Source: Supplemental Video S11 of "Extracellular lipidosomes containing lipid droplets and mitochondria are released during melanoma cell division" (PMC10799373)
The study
The authors use electron microscopy, fluorescence and live imaging to study lipid droplets, cell shape and extracellular vesicles in FEMX-I cells, a human melanoma line derived from a lymph node metastasis. They compare native cells with cells lacking the cholesterol-binding membrane protein CD133 (prominin-1).

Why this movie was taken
It belongs to the part that tests whether CD133 matters for lipid droplets. The cells are the CD133-deficient FEMX-I clone –/5, on fibronectin-coated glass-bottom dishes. Single panel: phase contrast in grey, with LipidSpot 610, a dye that accumulates in lipid droplets, in red. Widefield microscopy, 20x objective, 37 °C, 5% CO2. The printed clock, in minutes, runs from 0 to 960 over 97 frames, so about 10 min per frame (the methods state 2–5 min intervals over 12 h, which does not match). Scale bar 10 µm.

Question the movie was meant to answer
In cells lacking CD133, where are the lipid droplets, and what happens to the droplets, the cell bodies and their extensions over time?

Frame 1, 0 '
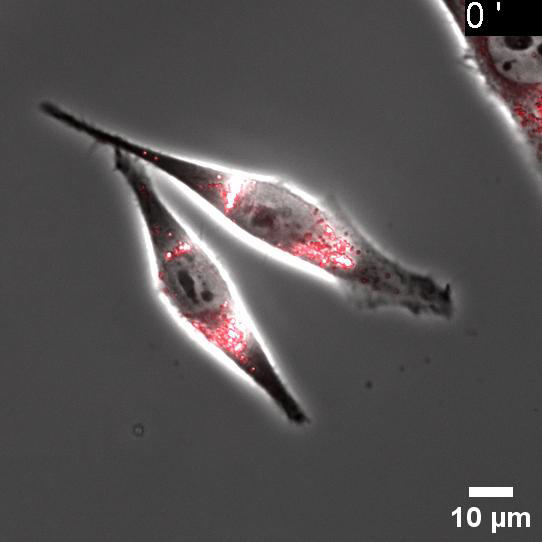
These CD133-deficient melanoma cells store surplus fatty acids and cholesterol as triglycerides and sterol esters in lipid droplets, which LipidSpot reports. Droplets are known to bud from the endoplasmic reticulum, travel along microtubules, and release lipid for membranes or for mitochondrial oxidation. CD133 normally sits in cholesterol-rich plasma membrane protrusions, and native FEMX-I cells are known to accumulate droplets in their extremities (PMC11776279), so the experiment asks where cells lacking CD133 hold and move them as they change shape.

At the start, two cells are stretched into bipolar spindles, presumably held by fibronectin adhesions at their ends and shaped by microtubules and actomyosin. Their bright phase halos indicate thick, raised bodies. One cell ends in a long, thin process and, at the opposite pole, a broader, ragged, thinner end, perhaps a leading lamella, though one frame cannot give direction. Its neighbour's tip touches or nearly touches the thin process. In both cells, droplets pack the cytoplasm on either side of the nucleus, with a larger cluster on one side; the nucleus excludes them, and only a few lie in the extensions. Without CD133, cells therefore still hold droplets, but near the nucleus rather than at the tips where native cells keep them. The distinct nucleoli fit interphase. A third, larger cell, only partly in view, also carries droplets beside its nucleus.

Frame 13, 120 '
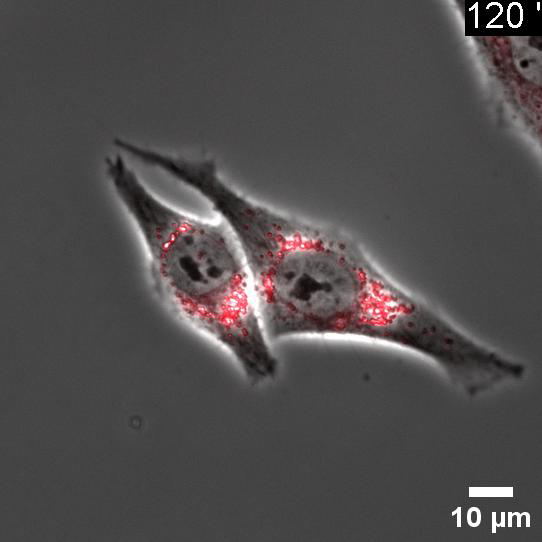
The larger cell migrates toward its broad end, supporting that end as the leading lamella. The lamella fans out over the first 40 minutes and the thin rear process shortens mostly later, as expected if the front grips fibronectin before actomyosin contraction and adhesion release bring up the tail. By 100 minutes, a flank protrusion, apparently from this cell, reaches the neighbour; by 120 it has broadened and the bodies lie side by side. The smaller cell's lateral protrusion at 40 minutes largely withdraws, and its lower process later shortens.

Both cells flatten, seen in weaker halos and wider, rounder nuclei. In the larger cell, the two polar droplet clusters loosen and extend around the nucleus, probably because the spindle no longer confines them to its ends, perhaps with microtubule rearrangement. Droplets remain mainly perinuclear, sparse in the extensions. Thus, CD133-deficient cells can rearrange droplets while migrating. The thinner cells resolve droplets better, so their number cannot be compared.

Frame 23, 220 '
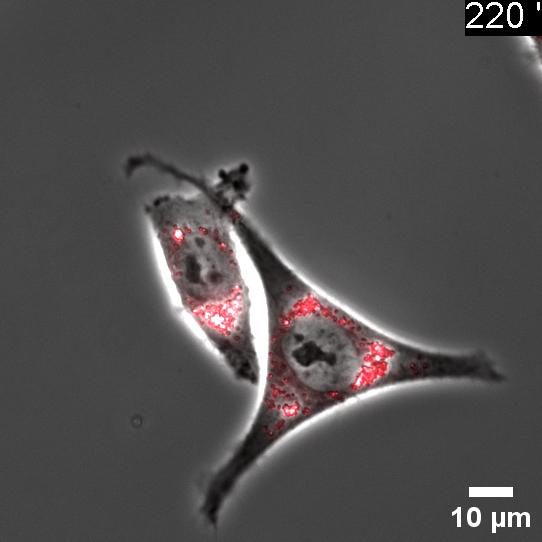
The larger cell repolarises. By 140 minutes it has pushed a new, thin, ruffling lamella from its lower flank, probably driven by Rac and branched actin. After 170 minutes this narrows into a long arm as the body thickens, suggesting actomyosin tension between adhesions. The nucleus moves about 15 µm, mostly toward the new arm, while the former front first extends out of view, then thins and retracts by at least 10 µm after 170, so its lead was temporary. The old rear tip moves only a few µm, and a gap opens between the neighbours' bodies.

Droplets occupy the new arm's base from about 140 minutes and later form a third perinuclear cluster there, leaving the distal arm almost empty. Microtubule transport or cytoplasmic flow could carry them; neither needs CD133.

The smaller cell abruptly withdraws its upper tip between 200 and 220 minutes, becoming blunt-ended. Its droplets concentrate mostly below the nucleus; their brighter signal may reflect stacking in a thicker cell rather than new lipid. Near the crossing, a ruffle of uncertain ownership collapses into dark knobs.

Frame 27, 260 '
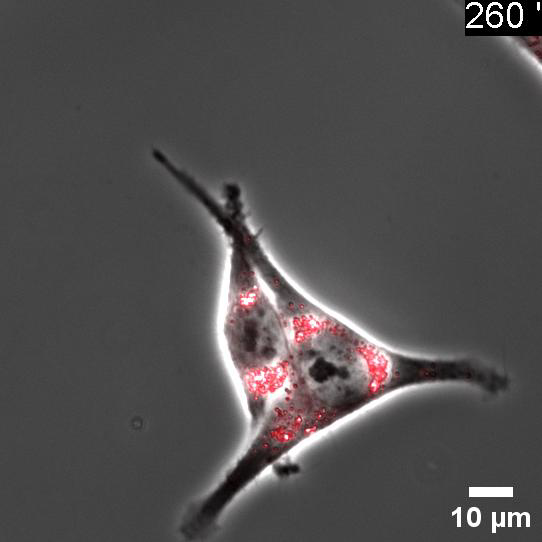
The smaller cell gives up its broad upper adhesion and pulls itself against its neighbour. After 230 minutes its nucleus moves about 20 µm in half an hour, fastest around 240–250, while the blunt end tapers into a point at the crossing and the gap between the bodies largely closes. Such quick narrowing suggests actomyosin contraction after adhesion release, perhaps with N-cadherin contacts, known in other melanomas, helping to hold the cells together. The process beyond the crossing straightens from a hook into a taut rod, consistent with tension, though its ownership is now uncertain.

The larger cell is displaced only slightly and extends its lower arm, whose tip spreads into a small lamella.

The smaller cell's droplets travel with its nucleus and are squeezed into caps above and below it. The larger cell keeps three clusters, the lower one loosening. The main clusters stay separate, with no visible droplet transfer, and the arms stay sparsely populated.

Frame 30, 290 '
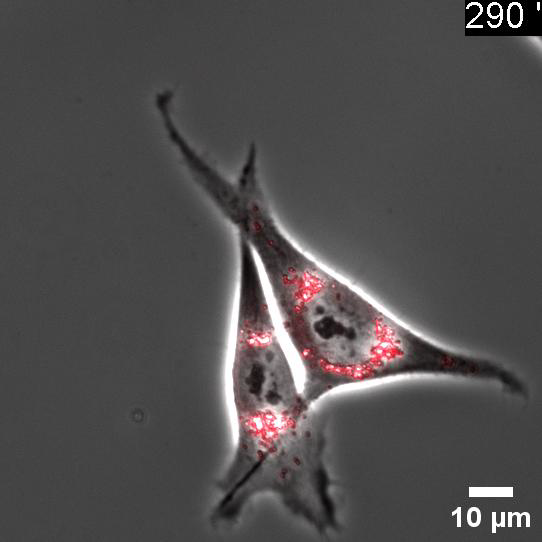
The two cells reverse direction and slide past each other, and the larger one gives up its newest arm. Its nucleus starts back toward the upper crossing first; the smaller cell's nucleus moves the opposite way mainly after 270 minutes, each about 10 µm in total, and a gap opens between the bodies. The larger cell's lower arm thins by 280 and no longer visibly supports its body by 290, leaving a thin rod over a fan-shaped lamella that probably belongs to the smaller cell. Contraction after adhesions weaken could empty the arm; the rod may be a stretched remnant, but a hidden connection is possible. At the crossing, a ruffle spreads and the long process lengthens, suggesting renewed protrusion there.

As the arm empties, the larger cell's loose lower cluster compacts into a band along its nucleus and approaches the side cluster. The smaller cell's two caps follow its nucleus, with a few droplets entering the lamella. Droplets thus stay mainly perinuclear without CD133; where the cells touch, ownership, and so transfer, cannot be resolved.

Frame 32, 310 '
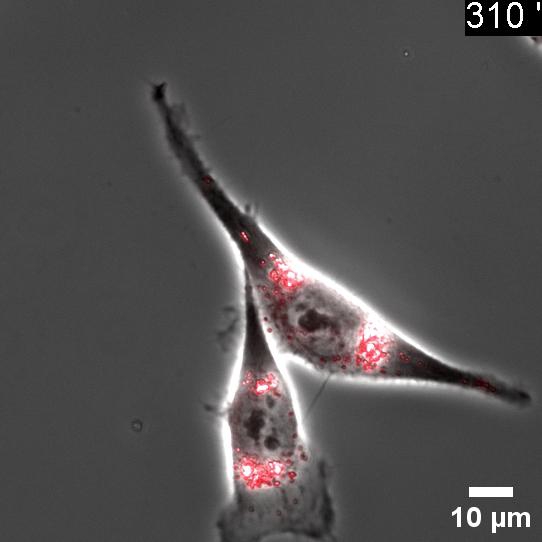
The larger cell finishes withdrawing its newest arm and becomes a bipolar spindle again, while the smaller cell pulls away behind its lamella. The link between them shrinks to a stalk by 300 minutes and a fine thread by 310, probably a retraction fibre left as contraction overcomes adhesion. The rod over the lamella fades as the stalk thins and lies along the same line, favouring the earlier idea of a hidden, stretched arm. The smaller cell's nucleus advances about 10 µm, mostly by 300 minutes, and its lamella extends out of view. The larger cell's nucleus moves more slowly toward the crossing, where the short spur retracts and the long process thickens in continuity with this cell.

In the larger cell, the band along the nucleus merges largely into the side cluster, restoring two polar clusters. Isolated droplets enter the long process, consistent with microtubule transport or flow. CD133-deficient cells can therefore place some droplets in extensions, though most stay perinuclear. The smaller cell's caps again follow its nucleus.

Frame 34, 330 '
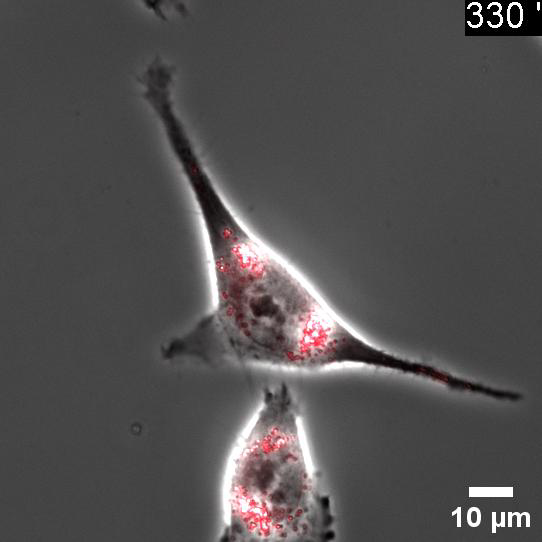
The smaller cell completes its detachment. By 320 minutes its tapered tail has recoiled into a rounded, thick dome, too fast for gradual disassembly alone and consistent with tension released when the last attachment failed. Fine threads, probably retraction fibres, remain between the cells. Its nucleus advances about 10 µm; by 330 the body flattens somewhat and its rear extends a small ruffling tip.

The larger cell protrudes a lamella from the freed flank by 320, which narrows to a wedge by 330. The ragged material visible there at 310 suggests this lamella had begun beneath the neighbour's tail. Its nucleus moves about 11 µm toward the long process, whose tip lengthens and spreads, while the opposite process thins with its tip almost fixed: a front–rear arrangement.

Without CD133, the larger cell's polar clusters still follow its nucleus, and a droplet string in the thinning process shifts toward the body. The new lamella is almost empty. The smaller cell's upper cap loosens after recoil.

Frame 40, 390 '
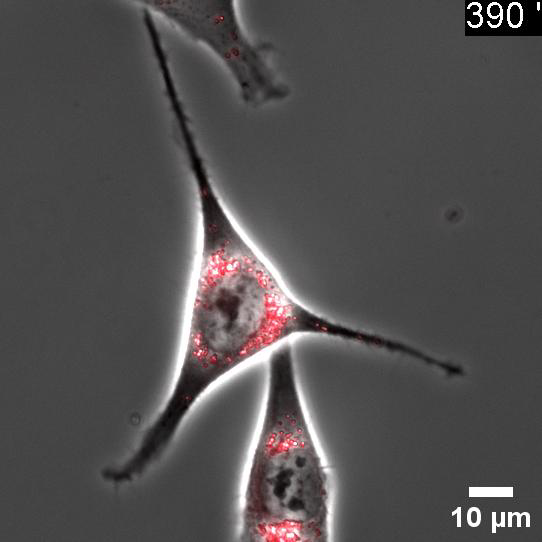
The larger cell repolarises again, from front–rear to tripolar. Its flank wedge, minor at 330, turns downward by 350 and grows into a long arm with a ruffling tip, then narrows. Meanwhile the opposite process shortens by about 14 µm, mostly before 360. The nucleus shifts about 8 µm toward the arm's side, consistent with actomyosin tension between unequal adhesions. The upper process loses its fan but lengthens, reaching or nearly reaching the edge of a flat cell that moves into view.

The smaller cell's detachment proves temporary: its rear tip advances roughly 10 µm to the larger cell's flank by 350 and stays there, while its nucleus moves little.

In the larger cell, the side cluster spreads into a crescent along the nucleus, and a small third cluster appears at the new arm's base from about 370, as with the earlier arm. Scattered droplets enter the processes, so droplet redistribution follows repolarisation without CD133, probably through microtubules or flow. Droplets remain mostly perinuclear in both cells.

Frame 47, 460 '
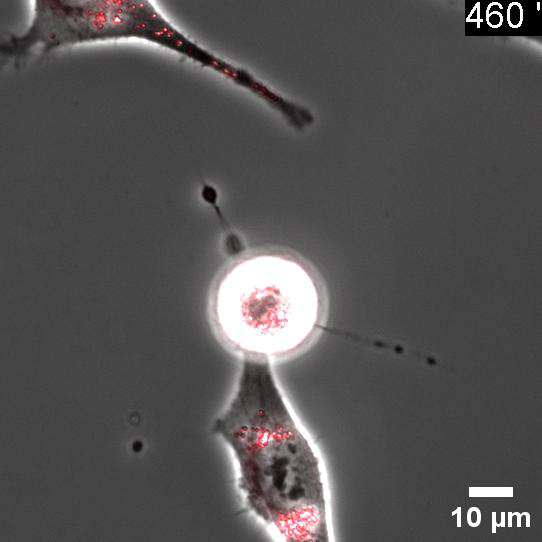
The larger cell pulls in its three arms and rounds into a smooth sphere, most likely entering mitosis. Its body thickens from 410 minutes as its nucleoli fade, and it is round by 440. Mitotic rounding is known to combine adhesion disassembly with RhoA-driven cortical tension and osmotic pressure. The absence of blebs argues against apoptosis, but division is not yet visible.

The arms collapse into retraction fibres beaded with dark swellings. The lower fibre has disappeared by 450, leaving a knob about 2 µm wide where the arm's tip adhered, probably a shed membrane fragment. Native FEMX-I cells are known to shed 2–6 µm vesicles loaded with lipid droplets when extremities retract incompletely at rounding (PMC11776279); this knob has no visible LipidSpot signal, as might be expected when droplets stay out of the arms. The upper fibre shortens, while the side fibre persists.

Droplets surround a dark centre, possibly condensed chromosomes; the halo may hide peripheral ones. Retaining droplets through rounding therefore does not require CD133.

The neighbour stays in contact, and its side protrusions at 410–420 mostly withdraw. The flat cell's front narrows into a process with droplets strung almost to its tip, so droplets can populate extensions without CD133.

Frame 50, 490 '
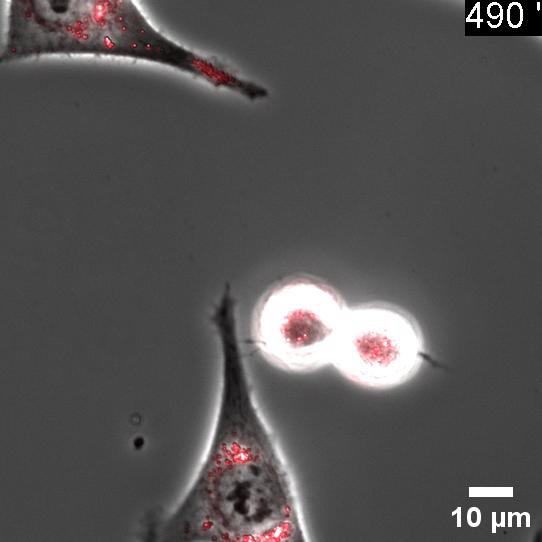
The larger cell divides, confirming that its rounding was mitotic. Between 460 and 470 minutes, a furrow cuts the sphere into two lobes, presumably by RhoA-driven actomyosin ring contraction after chromosome separation. By 480 it is deep and the daughters are nearly separate, though still touching; the halo hides any midbody bridge. Their axis rotates toward the persistent side fibre, and the leading daughter advances as this fibre shortens, so the anchored fibre probably guides or pulls it. The other daughter leaves the neighbour's tip after 480, with fine threads still between them.

Each daughter inherits a droplet cluster, so sharing droplets at division does not require CD133; the halo prevents judging equality.

The neighbour grows a lamella on the opposite flank and its nucleus moves about 10 µm that way, while its contact process thins into a free, ruffled tip. The flat cell's process retracts about 12 µm, packing its droplet string into a dense patch.

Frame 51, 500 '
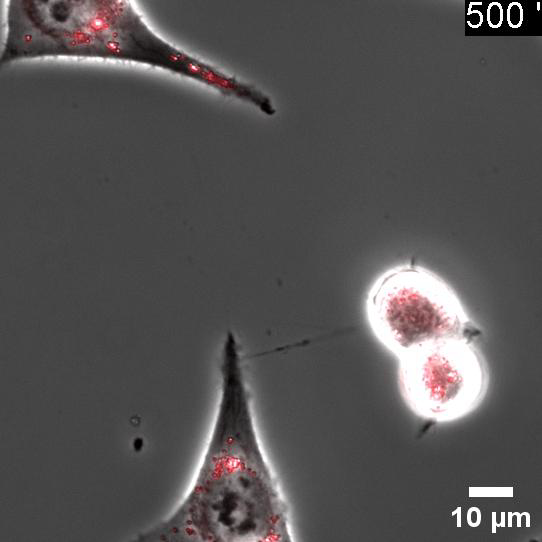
The daughters stay together after division and move about 20 µm away from the neighbour, their axis swinging by roughly 50°. This is roughly the direction of the side fibre, supporting the idea that adhesions there help pull them, although new traction could contribute. A thin, beaded strand, probably a stretched retraction fibre, now runs from near the neighbour's tip toward the pair. Small dark protrusions mark three sites around the pair, probably the first grip for respreading; the one near the cleft may include old fibre material. The upper daughter, probably the former trailing one, elongates and its halo thins, so it appears to flatten first. Its larger outline therefore need not mean unequal division.

Both daughters keep many LipidSpot-labelled droplets; in the lower one they lie beside a clearer zone, perhaps its re-forming nucleus.

The neighbour's free tip retracts about 12 µm, and its nucleus and upper droplet cap shift the same way. The flat cell's process extends about 4 µm as its packed droplets loosen into a string, so that packing was reversible without CD133.

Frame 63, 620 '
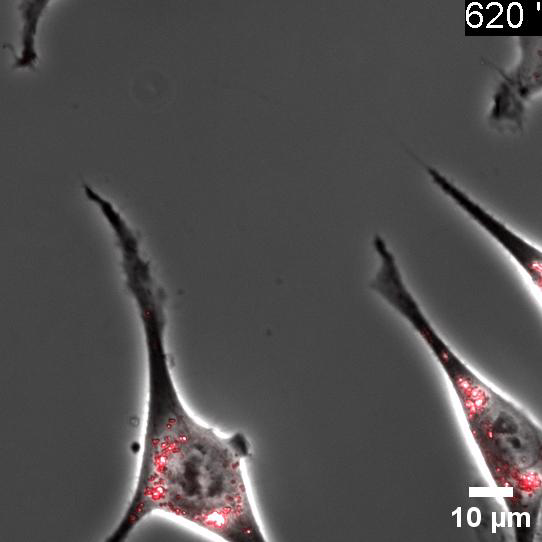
The daughters leave mitosis by respreading fast: by 510 minutes both have elongated with ruffling tips, and by 520 both are bipolar spindles, as expected when cortical tension falls and fibronectin adhesions rebuild. Nucleoli become distinct by about 560, so their nuclei have re-formed. As the daughters separate, a dark knob appears between them at 530 and a thin strand bearing it links them until 580, probably the midbody bridge; by 590 the knob lies beside one daughter and no link is visible, suggesting abscission. Their inherited droplets, scattered at 520, gather into clusters at the nuclear poles, so this arrangement is rebuilt after division without CD133.

The flat cell rounds by 540, its process collapsing to a retraction fibre. A LipidSpot-positive swelling on it is gone by 550, retrieved or lost, and no LipidSpot-positive fragment is visible where the fibre lay. At 590 the cell shows two lobes joined by a narrow neck, each with droplets, so it too very probably divides; one round lobe is still in view at 600.

The neighbour's process lengthens by over 40 µm, mostly after 600, and its nucleus follows about 11 µm. Its upper droplet cap spreads along the nucleus, but almost none enter the process.

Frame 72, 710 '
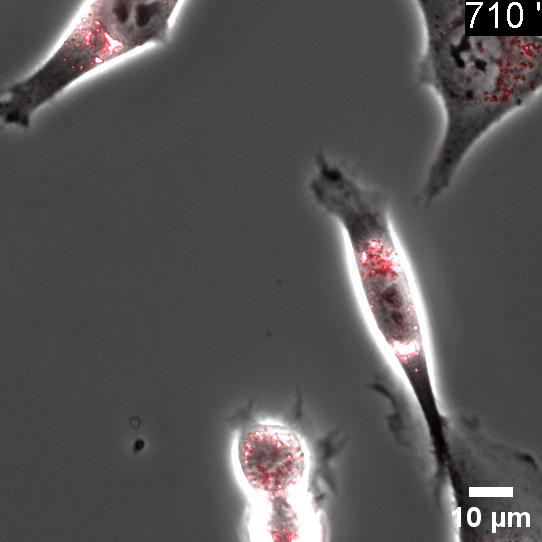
The neighbour enters mitosis and divides. It abandons the process it had just extended: the process is a thin strand by 640 minutes, and the cell is a sphere by 650. A bulb carries the retracting process back to the cell by 660, leaving a fine retraction fibre, and is no longer distinct by 670, so it was probably reabsorbed. The furrow forms between 680 and 690, when two lobes are already visible, and small protrusions around the pair at 710 suggest renewed adhesion. LipidSpot-positive droplets are present in both daughters, again inherited without CD133, though the halo prevents judging equality.

The earlier division's daughter in view migrates persistently. Its nucleus advances roughly 40 µm, mostly after 650, while its front spreads into a ruffled lamella and its rear narrows to a tail, consistent with front adhesion and rear actomyosin contraction. Its two droplet caps travel with the nucleus; by 710 the front cap is looser and the rear one compact. The lamella stays almost droplet-free. Another cell's thin, ruffling lamella reaches the tail, but no droplet transfer is visible.

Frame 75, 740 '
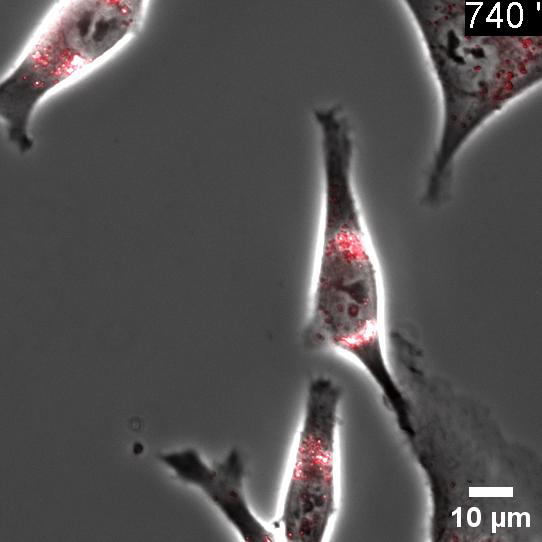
The neighbour's daughters leave mitosis by respreading quickly, repeating the recovery seen after the earlier division. The better-seen daughter has flattened by 720 minutes, with a ruffling tip and spikes that are probably retraction fibres or new filopodia. By 730 it is spindle-shaped, its tip nearly fixed, so the first grip forms fast and the body then narrows behind it. Its sister extends a forked arm, mostly after 730. In the first daughter, LipidSpot-positive droplets are spread through the body at 720 and gather largely behind the process by 740, again without CD133.

The earlier division's daughter narrows its lamella into a process whose tip advances about 12 µm. Its nucleus moves about 10 µm sideways while its tail shortens over the other cell's advancing lamella, consistent with rear detachment. A flank ruffle, which nearly meets the new daughter's tip at 730, shrinks to a knob by 740. The front droplet cap compacts again, the rear one curves around the nucleus, and few droplets enter the process.

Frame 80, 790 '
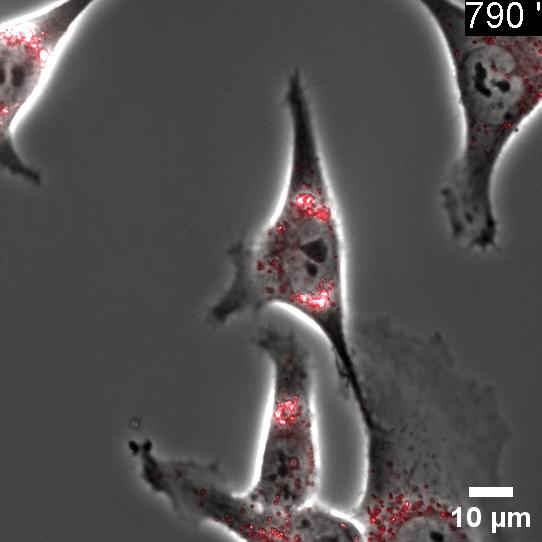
The earlier division's daughter repolarises. Its old flank knob is reabsorbed by 750 minutes, the cell narrows along its front–rear axis, and its front process advances about 10 µm. By 780 the same flank pushes out a new lamella, and between 770 and 790 the nucleus shifts about 9 µm that way, while the front tapers and the tail stretches thin over the other cell's lamella, consistent with new traction working against a still-attached rear. LipidSpot-positive droplets collect beside the nucleus at the new lamella's base, as in earlier repolarisations. The lamella stays empty and the two caps follow the nucleus.

The better-seen new daughter advances its tip, mostly by 760, then fans it out. Its nucleus follows, and its loose droplets compact into one tight cluster, with a few entering the process. Its sister loses the arm's fork; the arm thins, then broadens by 790 as the droplet-bearing body enters view and its tip reaches the knob left at the first mitotic rounding.

The flat-lamella cell follows its front, its droplets dense near the nucleus and sparse in the lamella. Thus, without CD133, droplets keep tracking nuclei and changing shape, probably through microtubules or flow.

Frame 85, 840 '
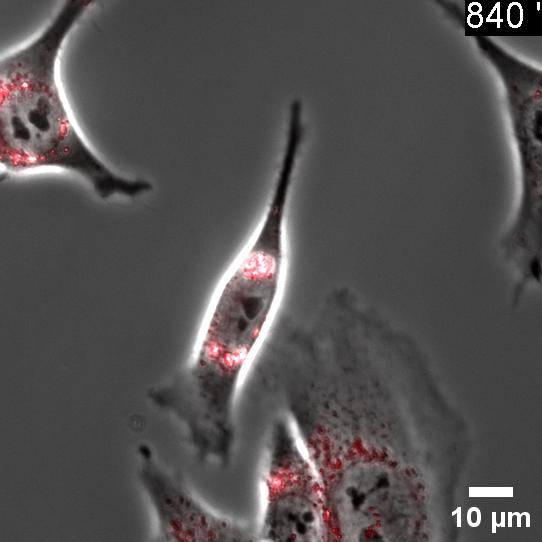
The earlier division's daughter reverses its migration by turning its flank lamella into a new front. The lamella widens by 800 minutes. The tail over the other cell's lamella then recoils about 20 µm by 810, consistent with its adhesions failing under actomyosin tension. The old front retracts several µm, then holds nearly fixed while its process thins into a tail. The nucleus moves about 19 µm toward the new front, mostly after 810, and the cell narrows into a spindle.

LipidSpot-positive droplets first spread from the rear cap and flank into a crescent around the nucleus, then regather into two polar caps by 840. This supports confinement by the spindle shape as one influence on clustering, independent of CD133.

The better-seen new daughter loses its fan by 810 at its neighbour's edge and withdraws about 18 µm, with its droplet cluster following; contact inhibition is possible. The flat-lamella cell advances beside it. The upper cell opposite extends a process about 25 µm, almost droplet-free.

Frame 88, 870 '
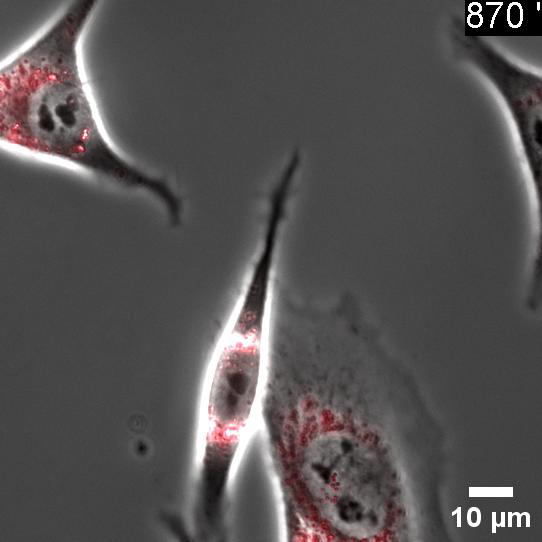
The earlier division's daughter migrates steadily toward its new front, confirming the reversal. Its nucleus advances about 16 µm in three nearly equal steps, and its tail tip follows by about 12 µm without a sudden recoil, suggesting that rear adhesions now release as contraction pulls. The ragged lamella narrows into a process extending out of view. Both LipidSpot-positive caps keep pace with the nucleus in the slimmer body, while a few droplets trail into the tail.

The flat-lamella cell's nucleus advances roughly 10 µm toward this passing cell, but its front edge hardly moves. Its droplets follow in perinuclear rows; the lamella remains almost empty. The new daughter between them withdraws largely out of view.

Its probable sister at the lower edge also retracts, drawing away from the knob left at the first mitotic rounding, which its front had reached. The knob stays in place without visible LipidSpot signal, about seven hours after it was left, so it is firmly attached and was not taken up. The upper cell's nucleus advances about 7 µm toward its bending, lengthening process, with droplets mostly behind it. Perinuclear positioning thus persists through steady migration without CD133.

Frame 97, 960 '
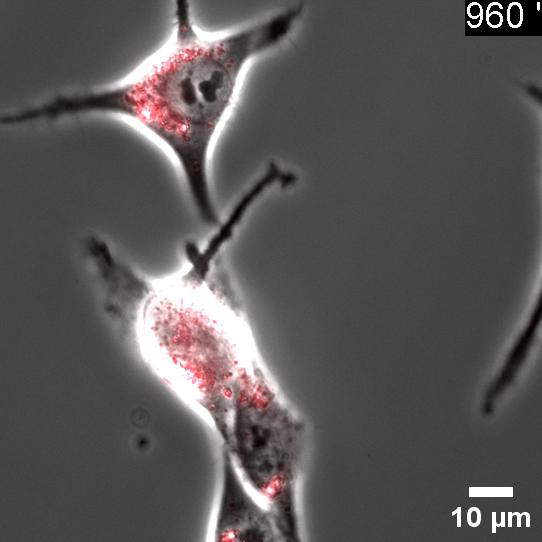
The flat-lamella cell migrates past the retreating daughter, then contracts. Its lamella emerges beyond the daughter's process by 900 minutes, apparently sliding beneath it. Its nucleus then moves about 20 µm by 920, and the front splits into two lobes. By 960 one lobe is a knobbed rod and the body is thick, with nucleoli no longer distinct. This could be early mitotic rounding, but contraction and halo could look alike.

LipidSpot-positive droplets surround this cell's advancing nucleus and trail into its narrowing rear. There another cell follows from 920, later with caps at both nuclear poles; overlap hides any transfer. The daughter's nucleus moves about 19 µm by 900 as its tail thins to a thread, gone by 920.

The upper cell's nucleus advances over 30 µm as it becomes four-armed, with most droplets in a crescent behind the nucleus and few in the arms. Thus, to the end, CD133-deficient cells keep droplets mainly perinuclear while rearranging them with shape and movement. Native FEMX-I cells are known to accumulate droplets in their extremities, and CD133 silencing to shift them to the perinuclear region (PMC11776279); these droplet-poor arms fit that shift, although this movie alone cannot show its cause.

